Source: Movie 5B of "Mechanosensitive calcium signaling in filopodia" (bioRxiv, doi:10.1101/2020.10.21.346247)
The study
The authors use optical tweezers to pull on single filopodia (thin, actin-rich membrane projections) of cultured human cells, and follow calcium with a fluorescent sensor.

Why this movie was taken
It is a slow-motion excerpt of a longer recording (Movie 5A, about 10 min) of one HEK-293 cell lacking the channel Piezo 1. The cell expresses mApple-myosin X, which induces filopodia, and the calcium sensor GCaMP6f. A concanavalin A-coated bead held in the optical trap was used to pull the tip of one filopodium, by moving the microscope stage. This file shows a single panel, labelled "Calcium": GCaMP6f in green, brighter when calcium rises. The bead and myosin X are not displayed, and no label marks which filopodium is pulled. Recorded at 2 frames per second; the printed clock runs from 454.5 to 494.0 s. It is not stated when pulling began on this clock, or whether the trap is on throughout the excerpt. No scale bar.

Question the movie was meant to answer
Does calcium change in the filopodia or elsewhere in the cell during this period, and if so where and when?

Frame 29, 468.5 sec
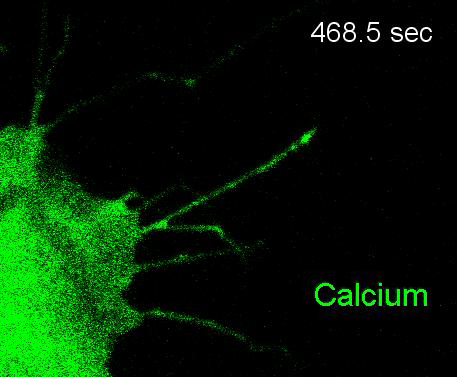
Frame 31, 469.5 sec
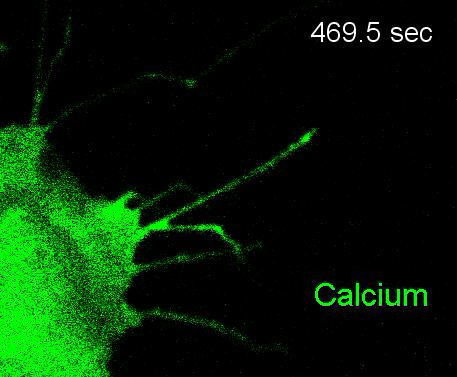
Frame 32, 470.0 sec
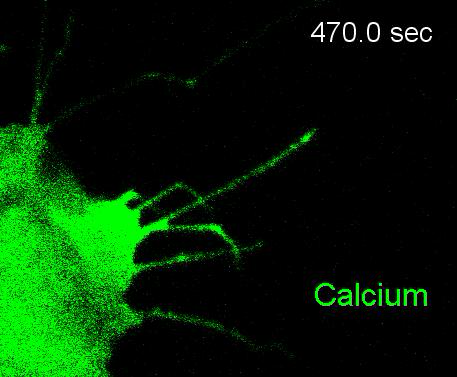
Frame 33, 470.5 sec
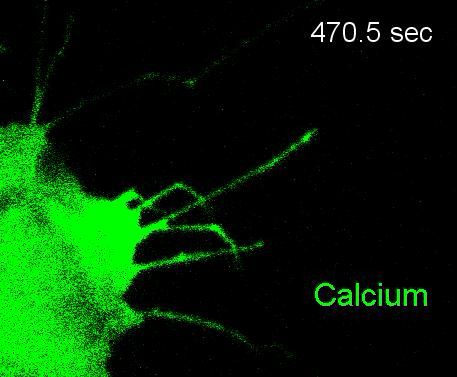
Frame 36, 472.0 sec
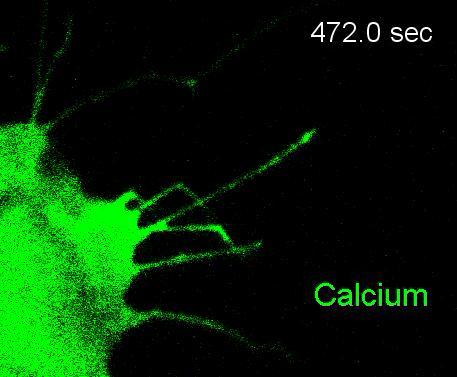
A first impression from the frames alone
The junction and kinked branch act as a semi-autonomous calcium compartment that pulses, shuts off and restarts while shaft and cell body do not follow. Seen: the junction and branch light up together at 468.5 s, after the shaft. They stay far brighter than the adjoining cytoplasm once that has cleared (about 475-487 s). They pulse near 476.5, 480 and 482-486 s, go dark together by 488 s, and the junction relights at 493-493.5 s with a weaker branch response. The long shaft shows no matching pulses, and by 487 s the link to the cell edge thins while the junction is still bright. Known: a compartment that empties in about a second needs continued or repeated supply to stay bright. Inference: the junction or branch has its own entry channels, and a narrow neck may isolate it from the cell body, somewhat like a dendritic spine. A branch point of filopodia as a separate calcium-signalling unit is not explained by simple tip-to-base flow.

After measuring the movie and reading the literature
Calcium zone at a filopodium's base pulses separately
In one cell, after a pulled filopodium switched to steady high calcium, the fork at its base, a side filopodium and the adjoining strip of cell edge pulsed together while the outer shaft stayed steady, so the base behaved as a partly separate calcium zone that leaks into the cell edge; where the calcium enters is untested.

What could not be tested comes first. There is no volume dye, no frame rate above 2 per second and no local block of calcium entry at the fork, so the origin of this signal is open. It is also one event in one cell.

The pulled filopodium of this Piezo1-lacking cell enters a steady high-calcium state at 467 s. One and a half seconds later the fork at its base and an unpulled, kinked side filopodium jump together, and at 470 s the cell cortex follows. The authors describe that cortical event. The question is what happens next.

All three pulses the first reader listed are present (about 477, 480, 482-486 s), as are the switch-off by 488 s and the relight at 493 s. Branch and junction correlate at 0.91 with no lag. The thin branch shares the pulses, so growth of the web is unlikely to be the main cause. The junction is partly clipped, so its amplitude is not reliable.

Several measurements go against a sealed, autonomous compartment. The adjoining cell edge pulses with the branch (r=0.90, no lag), fading out 2.5-3 um inside. A neighbouring filopodium also pulses weakly (r=0.79). The 493 s relight comes with a broad rise in the cell. The shaft ignores the pulses beyond 1 um, although pulses under half the branch size would be missed, but when the junction switches off its nearest 2 um fall too while the tip hardly changes.

The simplest reading, about even odds, is a second entry zone at the base that spills both ways. The main rival is a source in the cell edge that fills the branch through the link. Timing cannot separate them, because calcium could cross the 3 um branch within one frame. The shaft may be the trigger: both junction episodes begin within one 38 s shaft plateau, and the one short burst before it in the excerpt left the junction unchanged. That is two episodes and one burst.

Figure 2C plots this recording, and its base hot spots are visible without comment. Its time axis, shifted by about 48 s, puts the excerpt well after the trap was turned off. The branch lies off that plot. One of three other cells is related: in Movie 6 (thapsigargin) a base web stays bright while the shaft dims, though clipped and without volume control. Movies 2B and 4 show nothing similar.

Independent calcium events in growth-cone filopodia are known (PMC3907062). What remains new is a zone shared by a fork, an unpulled side filopodium and the cell edge, but not by the outer shaft.

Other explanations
(1) Source in the lamella edge, with junction and branch filled through a leaky link: about 28%. For: root follows at zero lag, topfil follows (1.63x), the 470 s cortical wave filled neighbouring filopodia, and cytoplasm rises at the 493 s relight. Against: pulses are relatively larger in the branch than in the root, and the mid filopodium hardly pulses (1.0-1.2x). Sensor volume and display offset weaken that ratio.
(2) Unresolved waves from the tip along the shaft: about 8%. For: the first rise follows the shaft by 1-1.5 s. Against: no shaft pulses beyond 1 um at the test's sensitivity, and the junction is off while tip and distal shaft remain near 3x baseline or more.
(3) Volume, focus or web growth as main cause: about 8%. For: the web grows and later merges with the lamella. Against: changes within 1 s, shared by the thin branch.
(4) Slow clearance or sensor unbinding after the 470 s wave: about 6%. For: the smooth fall at 471-475 s. Against: new rises at 477, 480, 482 and 493 s, and a fall within about 1 s at 487 s.

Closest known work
Nearest opened: PMC3907062. Xenopus growth-cone filopodia have periodic local calcium entries independent of growth-cone transients, mostly starting at the tip. Same: a filopodium can run calcium events apart from its parent structure. Differs: neurons, STIM1/TRPC1 entry, single filopodia. Left as new: pulses shared by a fork, an unpulled side filopodium and the cell edge, but not by the outer shaft, in one HEK cell.
PMC5146291 (opened): L-type channels raise calcium at myosin-X filopodium tips in cancer cells. Same: protrusion type and channel family. Differs: averaged tip signal, no compartments.
PMC6685976 (opening only): local Piezo1 flickers from traction forces; Piezo1-dependent, whereas this cell lacks Piezo1.
PMC8979587 (opening only): calcium influx compartmentalised by dendritic branch structure, in neurons.
A later peer-reviewed version of the preprint, recalled from memory, was not found in the open collection.

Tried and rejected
- Neck isolation / spine-like compartment: not supported; link and root follow at zero lag.
- Pulses fed by shaft waves: no matching shaft pulses beyond 1 um, for pulses of at least half the branch size.
- Ordering junction, branch and root in time: all best lags 0 s at 2 fps, so the source cannot be ranked.
- Red myosin X as volume reference: rises with green.
- Proximal shaft leading the relight: shaft 0-1 um and junction rise together at 493 s.
- Junction against earlier tip bursts in Movie 5A: not usable before about 420 s or after 508 s, because the lamella moves under the fixed ROI. I dropped an earlier statement that many bursts failed to light the junction; only 1 of 1 in the excerpt was measured.
- PMC3505761 was not in the open collection.

